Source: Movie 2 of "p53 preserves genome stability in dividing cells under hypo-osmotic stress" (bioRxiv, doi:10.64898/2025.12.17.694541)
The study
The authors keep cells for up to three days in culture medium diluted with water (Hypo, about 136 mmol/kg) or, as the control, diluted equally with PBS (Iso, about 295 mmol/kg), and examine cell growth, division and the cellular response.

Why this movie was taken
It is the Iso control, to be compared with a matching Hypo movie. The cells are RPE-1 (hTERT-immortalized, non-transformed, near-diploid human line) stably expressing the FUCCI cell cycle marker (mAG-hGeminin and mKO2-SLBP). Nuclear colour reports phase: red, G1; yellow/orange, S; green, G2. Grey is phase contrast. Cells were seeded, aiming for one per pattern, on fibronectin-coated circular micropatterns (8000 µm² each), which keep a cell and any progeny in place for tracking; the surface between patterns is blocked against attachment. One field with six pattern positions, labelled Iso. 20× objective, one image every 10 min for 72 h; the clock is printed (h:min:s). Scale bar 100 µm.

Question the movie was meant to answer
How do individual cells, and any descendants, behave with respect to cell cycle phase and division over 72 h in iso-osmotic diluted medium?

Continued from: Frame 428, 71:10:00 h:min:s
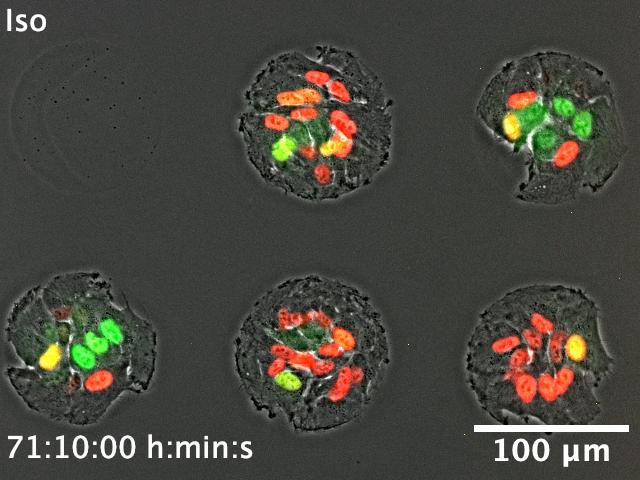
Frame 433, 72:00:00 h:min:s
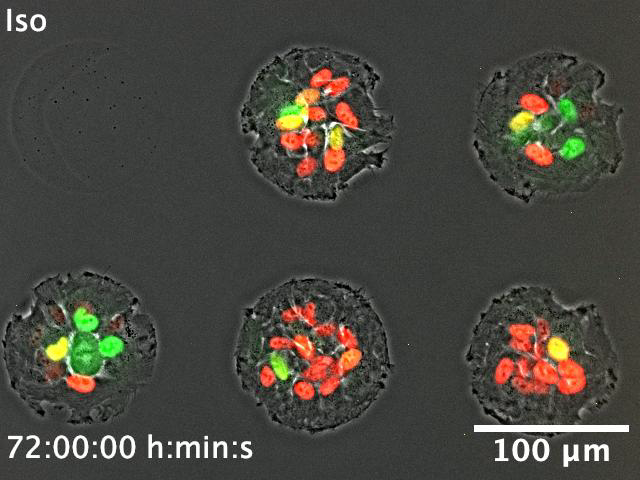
Two neighbouring upper-right cells pass through mitosis together, ending the three-day record with cells still dividing. Both held diffuse geminin at 71:10, rounded and were cleaving with bright edges by 71:30–71:40, and lost most geminin by 72:00, fitting APC/C activation. Two faint SLBP nuclei nearby are probably daughters of that disc's first division this round.

On the lower-left disc a third G2 cell follows: geminin spread by 71:40, and the cell is round and still geminin-rich at 72:00. A darker band across it may be chromosomes excluding the reporter. Newborns around it show faint SLBP, as in early G1. One upper-middle cell loses nearly all SLBP, as another gains geminin. A lower-middle cell born in the fourth round also nears or reaches G2, so rapid cycling can continue among about 16 cells. Lower-right cells mostly remain in G1, including three that have not entered S in at least 28 h since birth.

Counting divisions, five founders have become about 64 cells. Of the 40 cells present after three rounds, 24 have divided again, one is in mitosis, nine are in S or G2 and six remain in G1. Diluted iso-osmotic medium therefore sustains repeated cycling. A minority of cells stay long in G1; crowding may contribute but is not shown to be the cause, since a fraction of uncrowded RPE-1 cells also pause in G1 with high p21 [PMC5364389].

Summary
RPE-1 cells cycle by timed proteolysis. SLBP accumulates in G1, geminin joins it in S, and SLBP loss marks G2. At mitosis geminin spreads through the cell, probably as the nuclear envelope breaks down, then falls within about 20–60 min as the cell divides, fitting APC/C activation. Newborns then rebuild SLBP.

Five unsynchronised founders (three in G1, one S, one G2) all divided by 19:30. Second divisions ran from about 25:00 to 37:20, and third divisions from about 40:10 to 54:20. The fourth round began at about 55:20 on the upper-middle disc and had reached every lineage by 69:30, leaving about 64 cells at 72:00. Generation times were roughly 13–22 h through the third round, and at least 20 h for the lower-right cells in the fourth.

As daughters filled each fixed fibronectin area, G1 lengthened in some cells, yet S entry and mitosis continued; all eight third-round cells on the lower-middle disc divided again. Three lower-right cells instead stayed in G1 for at least 28 h. The groups circled their discs from the two-cell stage onward, and rim gaps opened and refilled.

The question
In iso-osmotic diluted medium, single cells repeatedly pass through G1, S, G2 and division, and most of their descendants do the same for 72 h. All five founders are shown at 00:00, two- and four-cell families at 36:00, fourth-round mitoses from 55:20 to 72:00, and a rounded, geminin-rich cell still dividing at 72:00. Of the 40 cells present after three rounds, 24 had divided again by 72:00, one was in mitosis, nine were in S or G2 and six were still in G1. I saw no persistent G2 or mitotic arrest and no obvious cell death; a few cells may have become quiescent in G1.

The movie answers the question clearly for these five lineages through about 55:00, but only partly later, because overlapping nuclei obscure individual pedigrees and some daughters. One field cannot give population rates, and the osmotic effect requires the Hypo movie, where one matching field shows four founders becoming only 11 cells by 72:00, mostly in G1.

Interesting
1. Cells rotate collectively through most of the record. The upper-right group circles clockwise from about 18:00 and the upper-middle group counter-clockwise from about 27:00, both to the end. Other groups reverse, the lower-right near 45:00 and the lower-left near 54:00, each around its third round of division. Direction therefore arises within each group, and divisions may reset it. Cell pairs and groups on circular patterns rotate, and pairs can stop and reverse, in other work [PMC4824460]. I am confident of the rotation, less so of its mechanism. Tracking many discs while inhibiting Rac, depleting N-cadherin or blocking mitosis would test it.

2. G1 length diverges between and within lineages. At eight cells per disc the first lower-right cells took about 14 h or more to gain geminin and three never did, while other eight-cell discs entered S sooner. Local contact could explain this, but so could p21: in RPE-1 cells p21 is passed from mother to daughters, scales with G1 length and arrests a fraction even without added stress [PMC5364389]. The difference is clear, but with five lineages the cause is a guess. Live p21 and CDK2 sensors on discs of several sizes would separate these.

3. Neighbours sometimes enter mitosis together (lower-middle pairs at 62:50 and 65:20; upper-right at 71:10). Shared birth timing is likely; contact signalling or chance remains possible. Confidence is low. Nuclear tracking with shuffled-lineage statistics, and discs seeded with unrelated cells, would test this.

